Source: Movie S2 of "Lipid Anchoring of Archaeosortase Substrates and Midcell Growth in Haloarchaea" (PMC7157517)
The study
The authors work with the archaeon Haloferax volcanii, whose cell wall consists solely of the S-layer glycoprotein (SLG). They use deletion mutants, biochemistry and live imaging of fluorescent fusions to ask how surface proteins are lipid-anchored and how this relates to cell growth and shape.

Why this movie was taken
To follow newly made SLG in living cells. The cells carry a plasmid with a second, tryptophan-inducible copy of SLG tagged with msfGFP inserted after its secretion signal; untagged SLG is also made. Cells grow in a CellASIC microfluidic device. Single panel: phase contrast in gray merged with msfGFP fluorescence (FITC channel) shown in red. Printed labels read "No Induction" and later "Induction". The caption says 5 min intervals for 12 h: no tryptophan for the first 6 h, then 500 µM tryptophan from 6 to 12 h. The file has 121 frames, fewer than this implies, so exact frame times are unsure. No clock is printed. The large dark squarish objects are not named in the paper. Scale bar 5 µm.

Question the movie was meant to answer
Where, if anywhere, does tagged SLG signal appear in the cells before and after tryptophan is added?

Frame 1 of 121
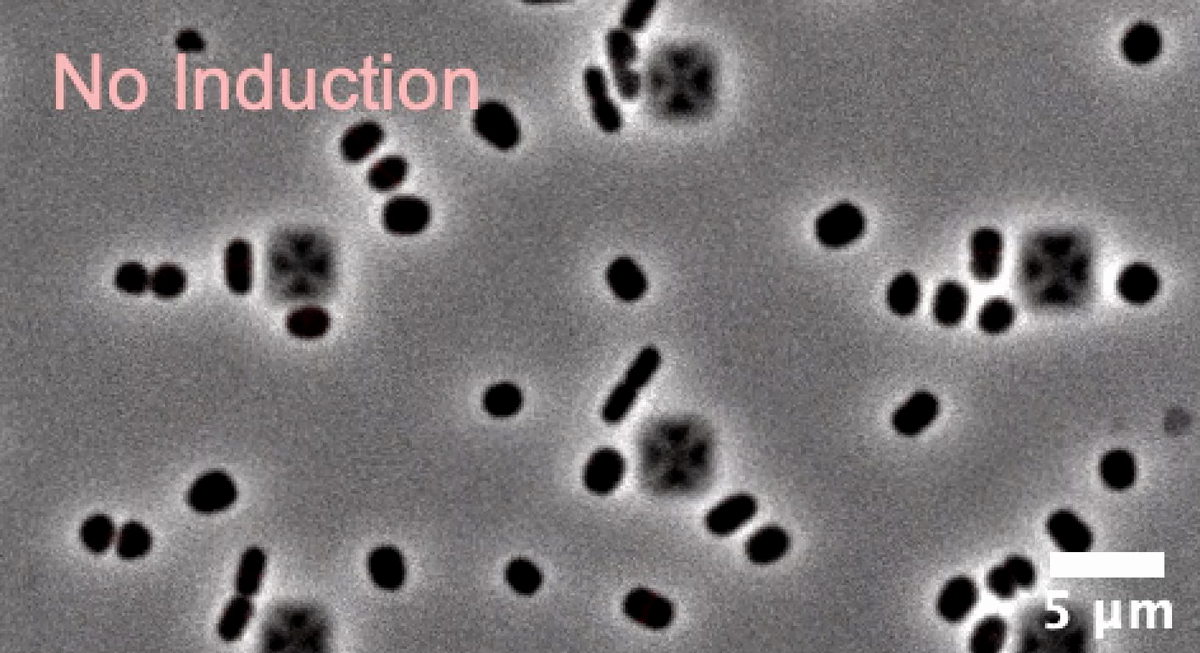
These *Haloferax volcanii* cells are enclosed by a membrane and, outside it, a single wall: a lattice of S-layer glycoprotein (SLG). From other work, SLG is made with a signal peptide, exported across the membrane, glycosylated, and, in a fraction of molecules, processed at its C-terminus by the archaeosortase ArtA and anchored to lipid. Because this lattice is the whole wall, a growing or dividing cell must keep adding SLG while staying sealed, either at particular sites or all over the surface. Here the cells make untagged SLG throughout, and tryptophan will later switch on a second copy carrying msfGFP, so the tag should report protein made after induction, provided the fusion is exported and assembles normally.

Now the inducer is absent and the population is sparse. Cells range from short rods to rounded ovoids, and several sit as touching or waisted pairs, consistent with recent or ongoing division. Nearly all lack msfGFP signal. A few carry a barely detectable trace, including one rod beside a squarish object with a faint band near its middle; this could be leaky expression, but at this level autofluorescence or background is equally possible. The squarish objects are probably supports of the microfluidic chamber, not cells.

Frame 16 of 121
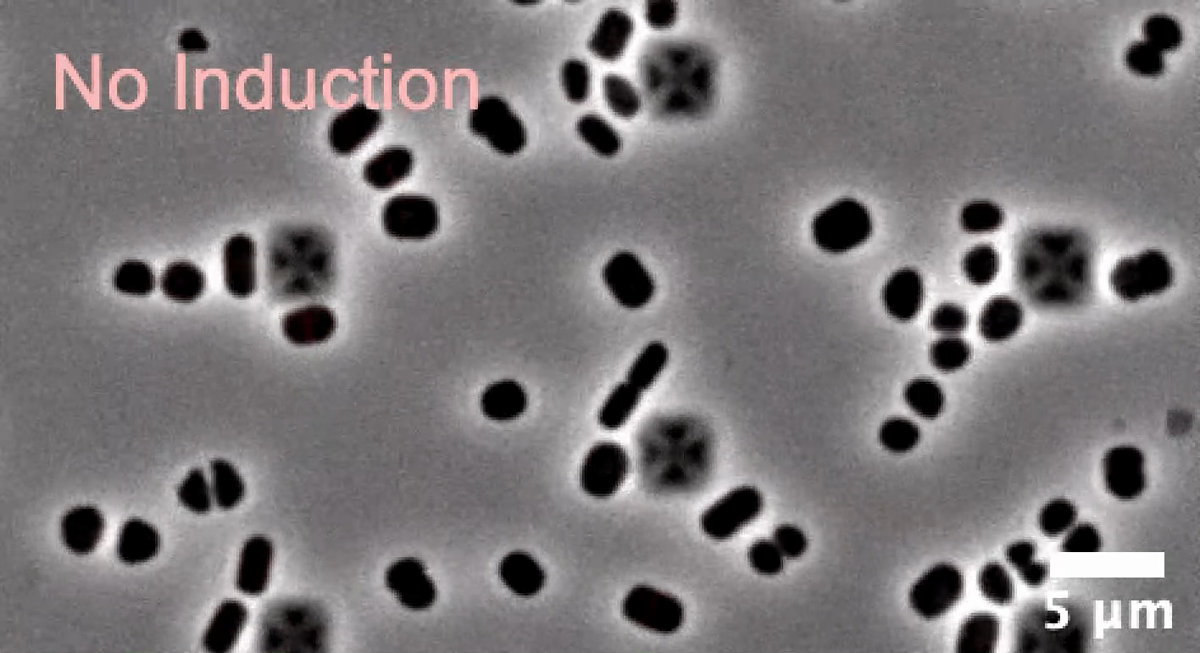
The population is growing and dividing on untagged SLG, with projected cell area on course to double in roughly 27 frames. The pace of cytokinesis differs between cells: one ovoid at the lower left notches and splits within about four frames into daughters with flattened facing sides, whereas the isolated, already waisted cell right of centre takes about eight frames to narrow to a thin neck and resolve into two. The round cell beside the right-hand support lengthens first and is only now waisted, so the cells are out of step. In other work, FtsZ1 marks midcell and recruits division proteins, while FtsZ2 acts in constriction [PMC8187382]. Each split creates new surface, so the wall must gain SLG there or rearrange existing lattice, but unlabelled SLG cannot show which.

Without tryptophan, msfGFP stays at or near background. The rod that had a faint midcell band has divided near that position, and the still unwaisted ovoid beneath the left-hand support now shows a weak trace across its middle. Leaky tagged SLG at future division sites would fit, but the signal is too faint to exclude autofluorescence.

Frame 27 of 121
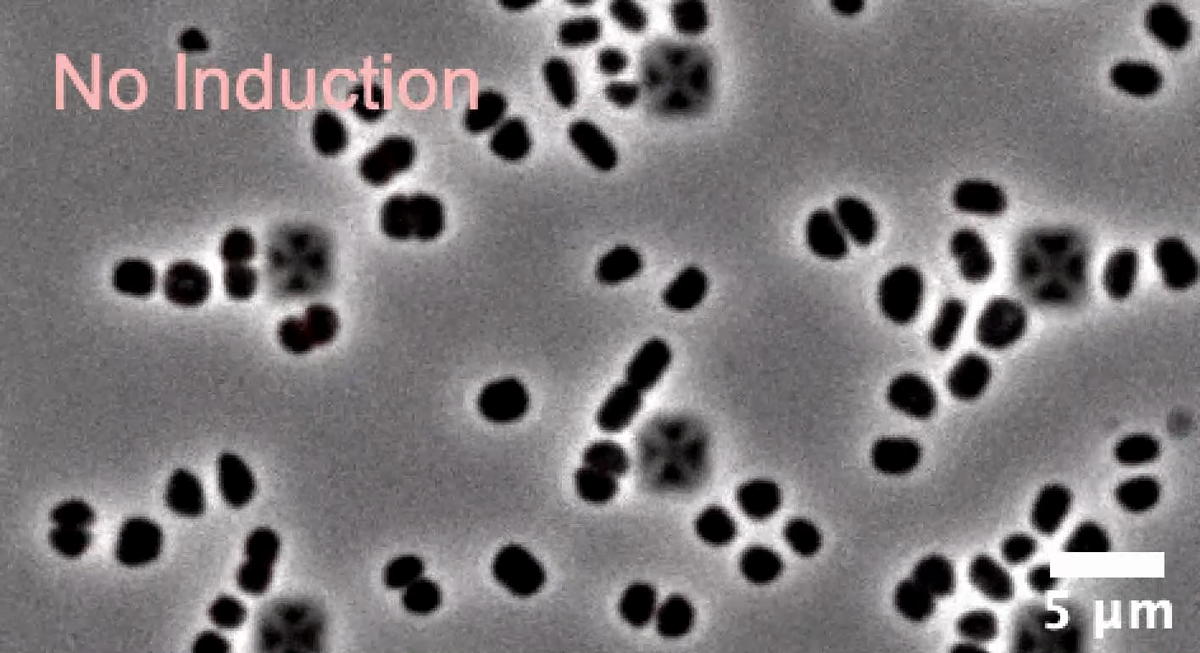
The population keeps doubling out of phase, and cytokinesis is usually much quicker than the growth before it. The isolated central ovoid shows little change, then pinches and separates within a few frames, and the ovoid against the lower central support is cleft just as fast. The pace varies: the rod below the central ovoid was already notched and keeps its two halves end to end throughout, and one small cell at lower centre stays waisted for most of the interval before its halves part. The large ovoid left of the right-hand support first indents more on one side, so its envelope probably does not always constrict evenly around its circumference. At far right, a broad waisted cell leaves two daughters that are each longest parallel to the division plane. The untagged SLG wall evidently accommodates this sharp local bending.

Without tryptophan, msfGFP remains near background. The ovoid beneath the left-hand support has now constricted about where its faint trace crossed it, and a second ovoid at lower centre, also with a faint line across its middle, has split there. This strengthens the link between trace and division site, but does not show it is leaky tagged SLG.

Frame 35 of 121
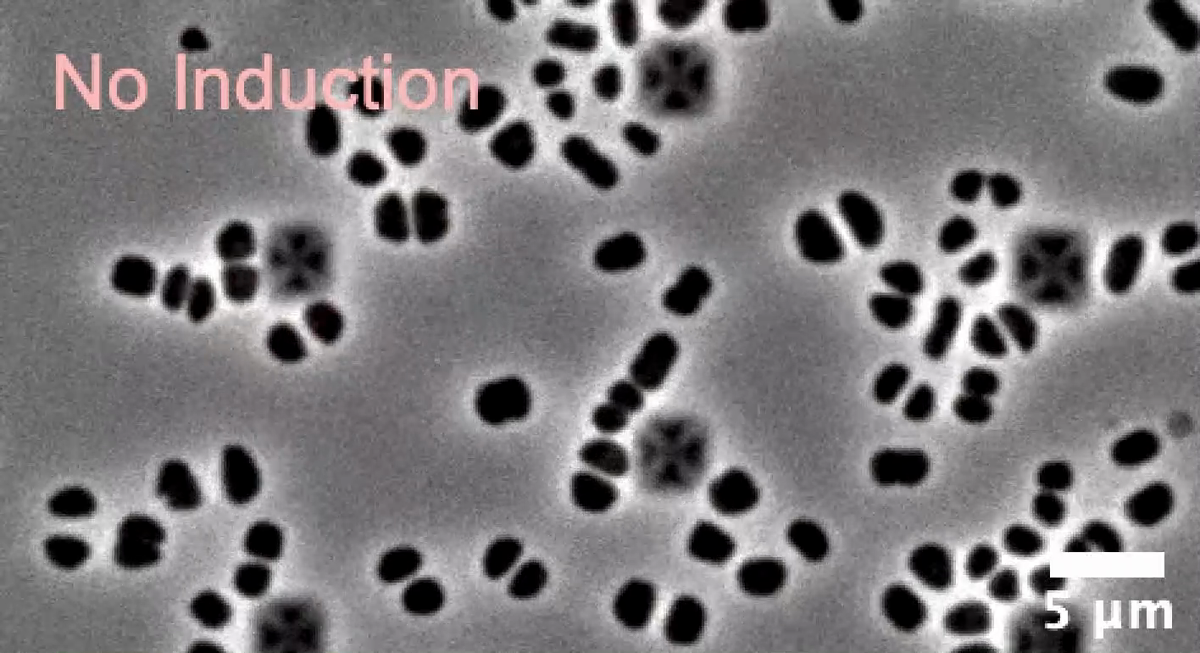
Several cells complete cytokinesis, and in wide cells the envelope closes from one side rather than as an even ring. The large ovoid left of the right-hand support develops a single deep notch that crosses the cell over several frames before two daughters separate. Its round neighbour notches at its lower edge, then a cleft quickly spans it, leaving flat-faced, wedge-shaped halves. The narrower cell below this cluster instead lengthens and waists on both sides. This supports the earlier suggestion of uneven constriction: probably the FtsZ-driven machinery, or the wall remodelling that accompanies it, is sometimes active on only one side of a broad cell. The SLG lattice must gain or rearrange subunits along each new face without opening.

Without tryptophan, tagged SLG does not accumulate. The round cell left of the left-hand support, which carried a faint trace, divides into two narrow daughters, and the pair beneath that support separates with a trace mainly in one daughter. That trace fades abruptly in one frame together with a faint tint over the whole image, so its fall is a recording effect and says nothing about loss of label. The source of the trace remains unresolved.

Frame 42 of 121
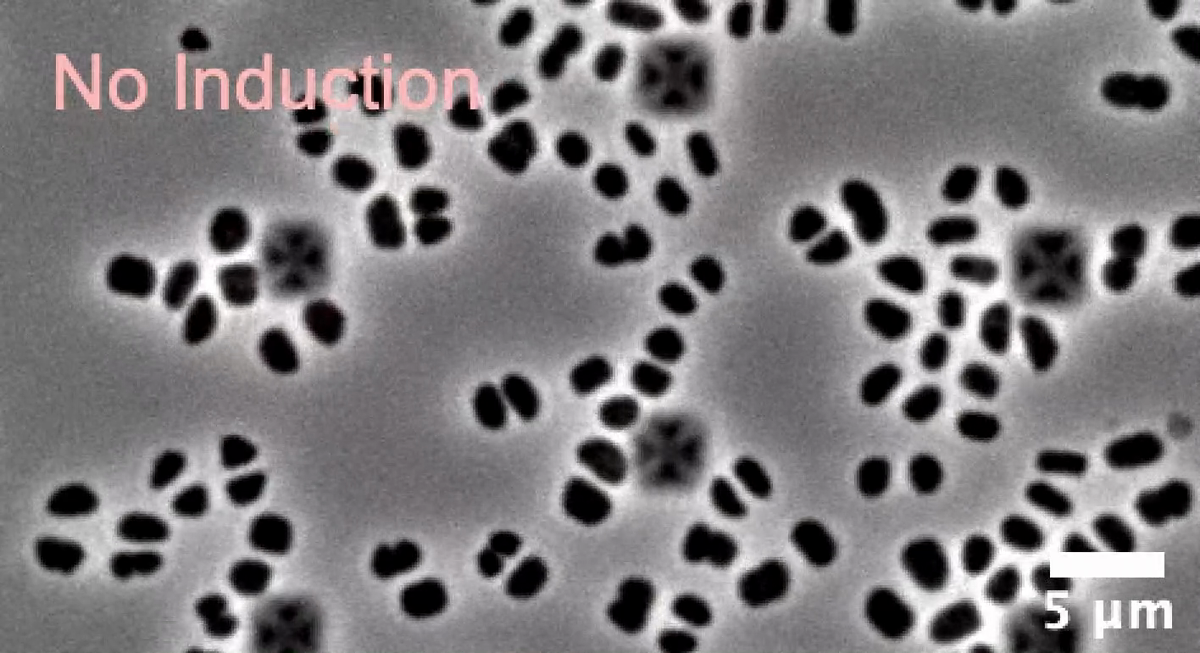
The cells are starting another round of division, and in broad daughters the new plane forms roughly at right angles to the last. In the flat-faced pair left of the upper support, one sister notches, then splits across its long axis, while the other stays whole. The left sister of the large pair near the right-hand support does the same. Daughters that are longest parallel to the old plane therefore divide across that length, so cell geometry probably helps place the FtsZ machinery; sisters need not divide together.

Another isolated ovoid, in the central clearing, again shows one-sided closure: a notch opens on its lower edge, deepens within a frame or two, and soon leaves two daughters. The ovoid above it, itself a daughter of the central ovoid that divided earlier, now has a similar notch on its upper edge. By contrast, narrow rods waist more evenly.

Without tryptophan, msfGFP stays near background despite this rapid surface remodelling, with only the old trace in the cell beneath the left-hand support. The new wall is evidently being built largely from untagged SLG.

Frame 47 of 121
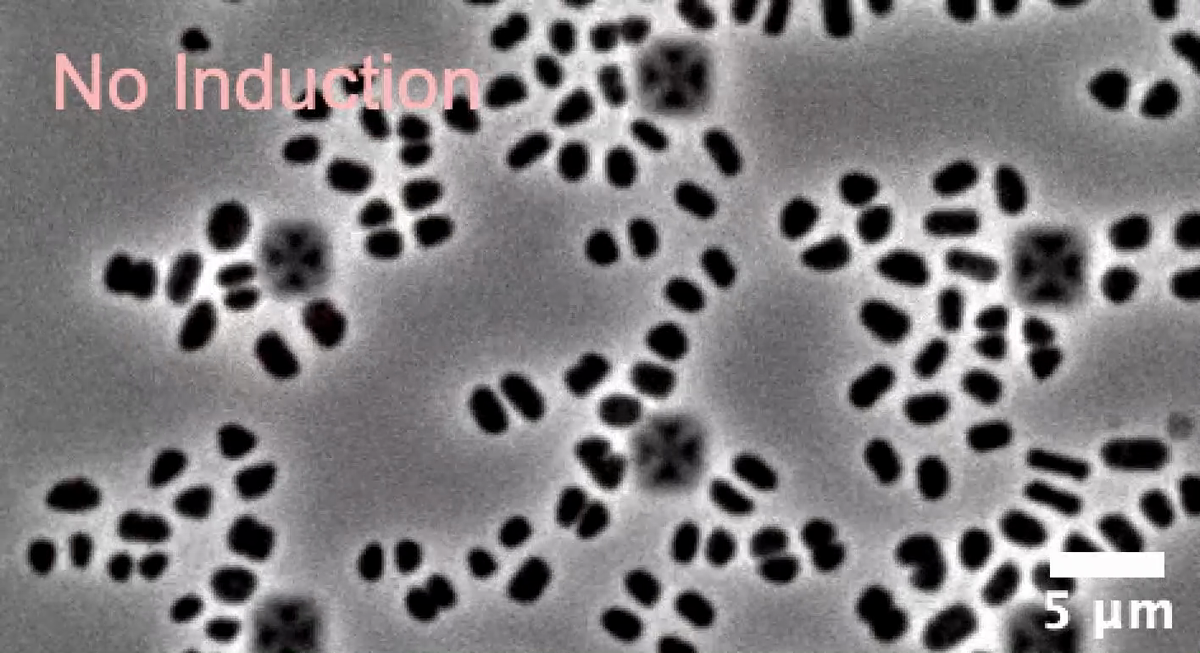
Cytokinesis now runs to completion across much of the population. The ovoid notched on its upper edge is cleft within about two frames, leaving two elongated daughters that lie side by side, then swing apart, so their envelopes are fully separated. The round cell left of the left-hand support likewise splits into two narrow daughters. Beside the right-hand support, two neighbouring cells divide almost together, so neighbours can be in phase even though the population is not.

One-sided closure recurs: a broad cell at lower right has a deep notch that leaves it C-shaped, and the ovoid against the lower central support is similarly indented. Nearby, two narrow rods lengthen with little widening, so growth there is mainly along the long axis. Where their SLG enters cannot be seen.

Tagged SLG still does not build up. The undivided cell beneath the left-hand support keeps its weak trace without clear brightening, which fits residual leak or autofluorescence better than active induction.

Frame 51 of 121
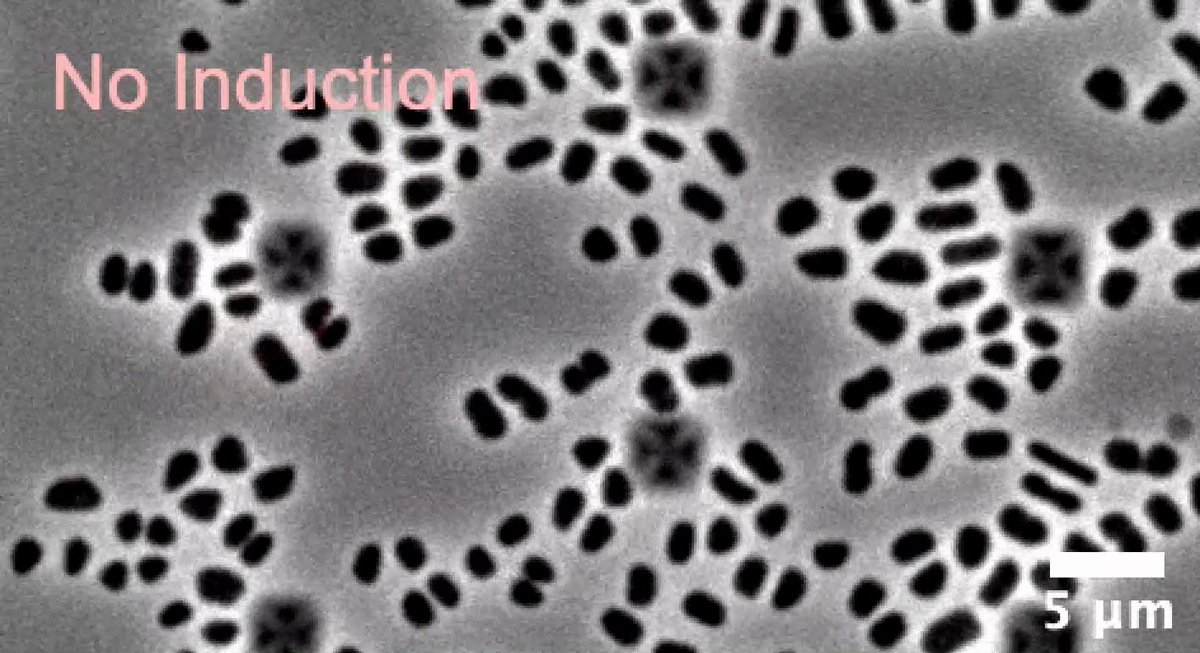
Cells that had begun to constrict now complete cytokinesis within one to three frames, much faster than the growth before it. The C-shaped cell at lower right and the indented ovoid against the lower central support both close from the notched side and leave separate daughters. The small ovoid below and left of that support goes from first notch to split in about two frames. By contrast, the broad rod at far lower right waists more evenly before its halves part. One-sided closure therefore usually leads to division here, rather than being a passing deformation.

Some flat-faced daughters drift apart and become rounder, so the new SLG-covered faces stay pliable after separation, probably through lattice rearrangement or further subunit insertion.

Without tryptophan, msfGFP remains near background. The cell beneath the left-hand support is now deeply cleft from one side, and its weak trace lies close to the cleft. This again suits slight leak at the division site, but the signal is still too faint to exclude autofluorescence.

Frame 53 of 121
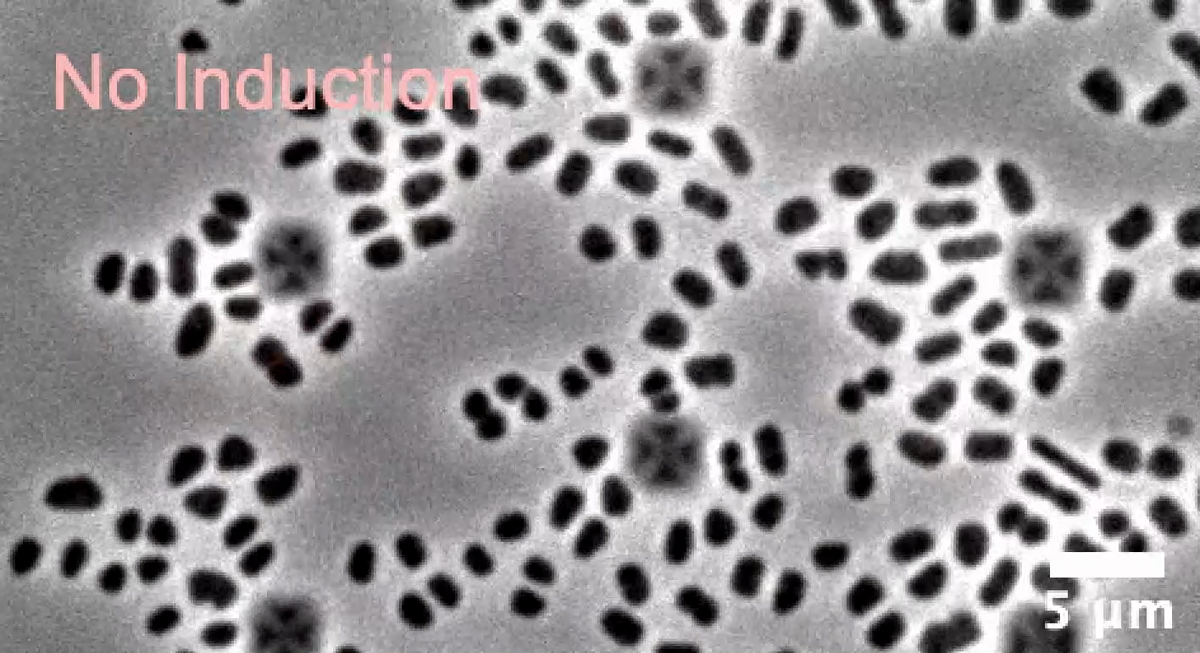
A wave of cytokinesis is finishing, with one-sided and even constriction running side by side. The cleft cell beneath the left-hand support has separated into two daughters, and the side-by-side pair in the central clearing has split into four lobes. In the tapered cell left of the right-hand cluster, a notch opens on the lower edge within one frame and then deepens, lying nearer the broad end than the tip; the division machinery probably responds to cell shape or volume, not only to length. Below it, a narrower cell constricts evenly to a thin neck between two nearly round daughters, so its envelope is remodelled around the whole circumference.

The rod beneath the left-hand support is now waisted, with a faint msfGFP-channel trace at the waist. This is another coincidence of trace and division site before induction, favouring slight leak of tagged SLG there, though autofluorescence remains possible. The paler interiors across the field reflect changed phase contrast, not expression.

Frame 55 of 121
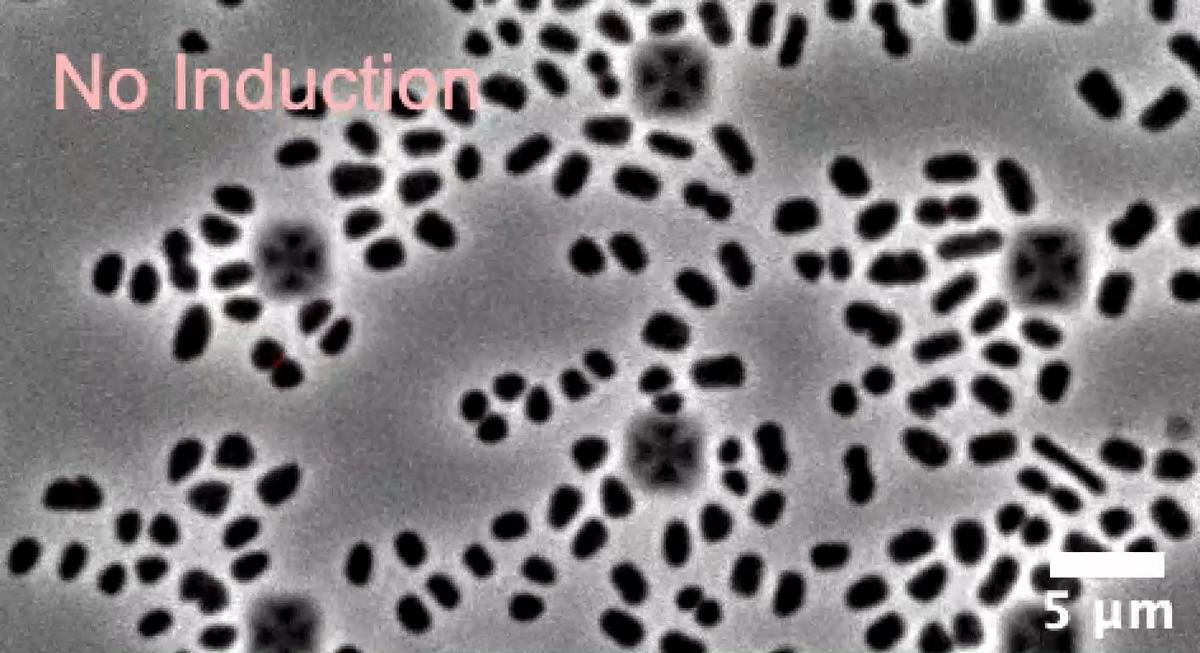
Cytokinesis finishes within one or two frames in several cells, through both modes already seen. The tapered cell left of the right-hand cluster closes from its notch and leaves one wedge-shaped and one narrow, tall daughter. Its larger neighbours to the right and below are now indented, the latter with a deepening notch. By contrast, the rod below the upper support pinches from both sides into two joined lobes, and a narrow rod beside the lower central support separates into two small round daughters. Division has outrun growth: a typical cell now covers about 1.6 µm², against about 2.3 µm² when the movie began, so repeated divisions have left the cells smaller and narrower.

Beneath the left-hand support, the waisted rod has tightened to a thin neck, and its faint msfGFP-channel trace roughly doubles at the junction as the envelope closes around it. A second, weaker trace appears at the neck of a dividing rod near the right-hand support. Both favour leaky tagged SLG gathering at division sites, but other dividing cells mostly lack a clear trace, and autofluorescence cannot be excluded.

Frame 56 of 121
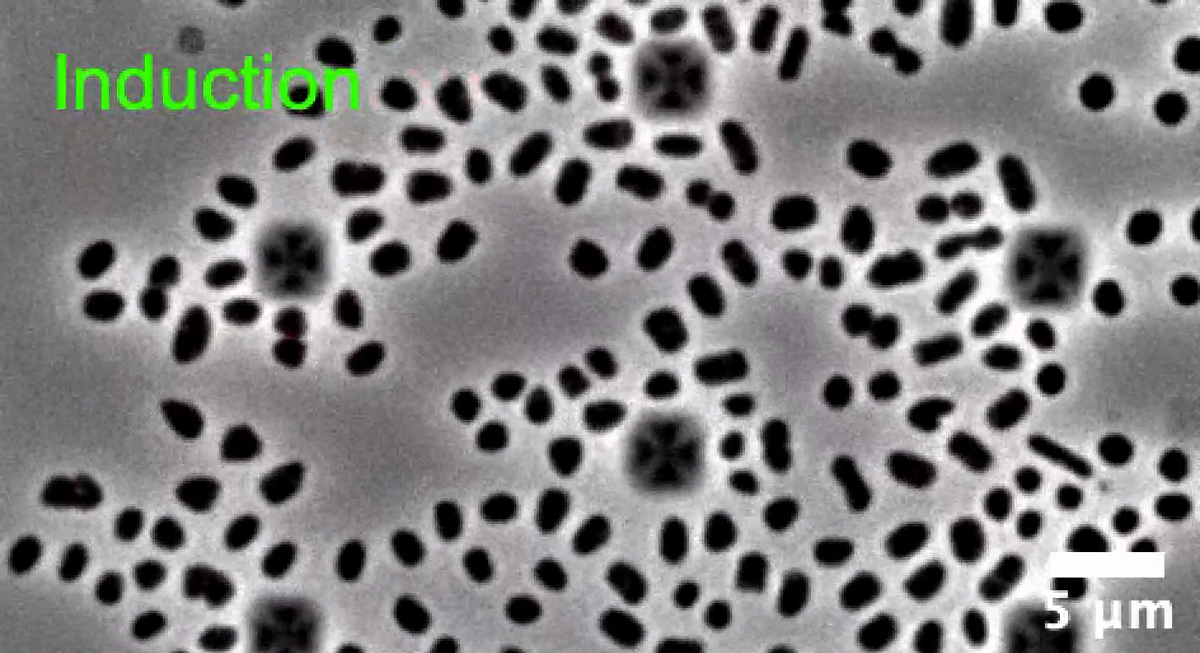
Tryptophan has now been supplied, since the label reads "Induction", but the cells show no new tagged SLG. The inducible copy must first be transcribed and translated, and the fusion exported, folded and made fluorescent, so a lag is expected. The thin-necked pair beneath the left-hand support keeps its trace at the junction, no brighter than before. This trace predates induction, so it is a baseline, not a response.

Many cells have shifted or turned within this single step: that pair swings upright toward the support, and the two daughters in the central clearing move apart. The medium switch probably disturbed them, and a time gap is possible. Several rods toward the far right now look nearly round, while cells elsewhere keep their shape. Their long axis shortens by about a third with little change in width, which is what rods tipped on end would show; rounding up at constant volume should have widened them. Some loss of volume remains possible, and tryptophan need not be the cause.

Division continues. The notched cell left of the right-hand cluster has nearly split into two lobes, and a neighbour below it is cleft into a C.

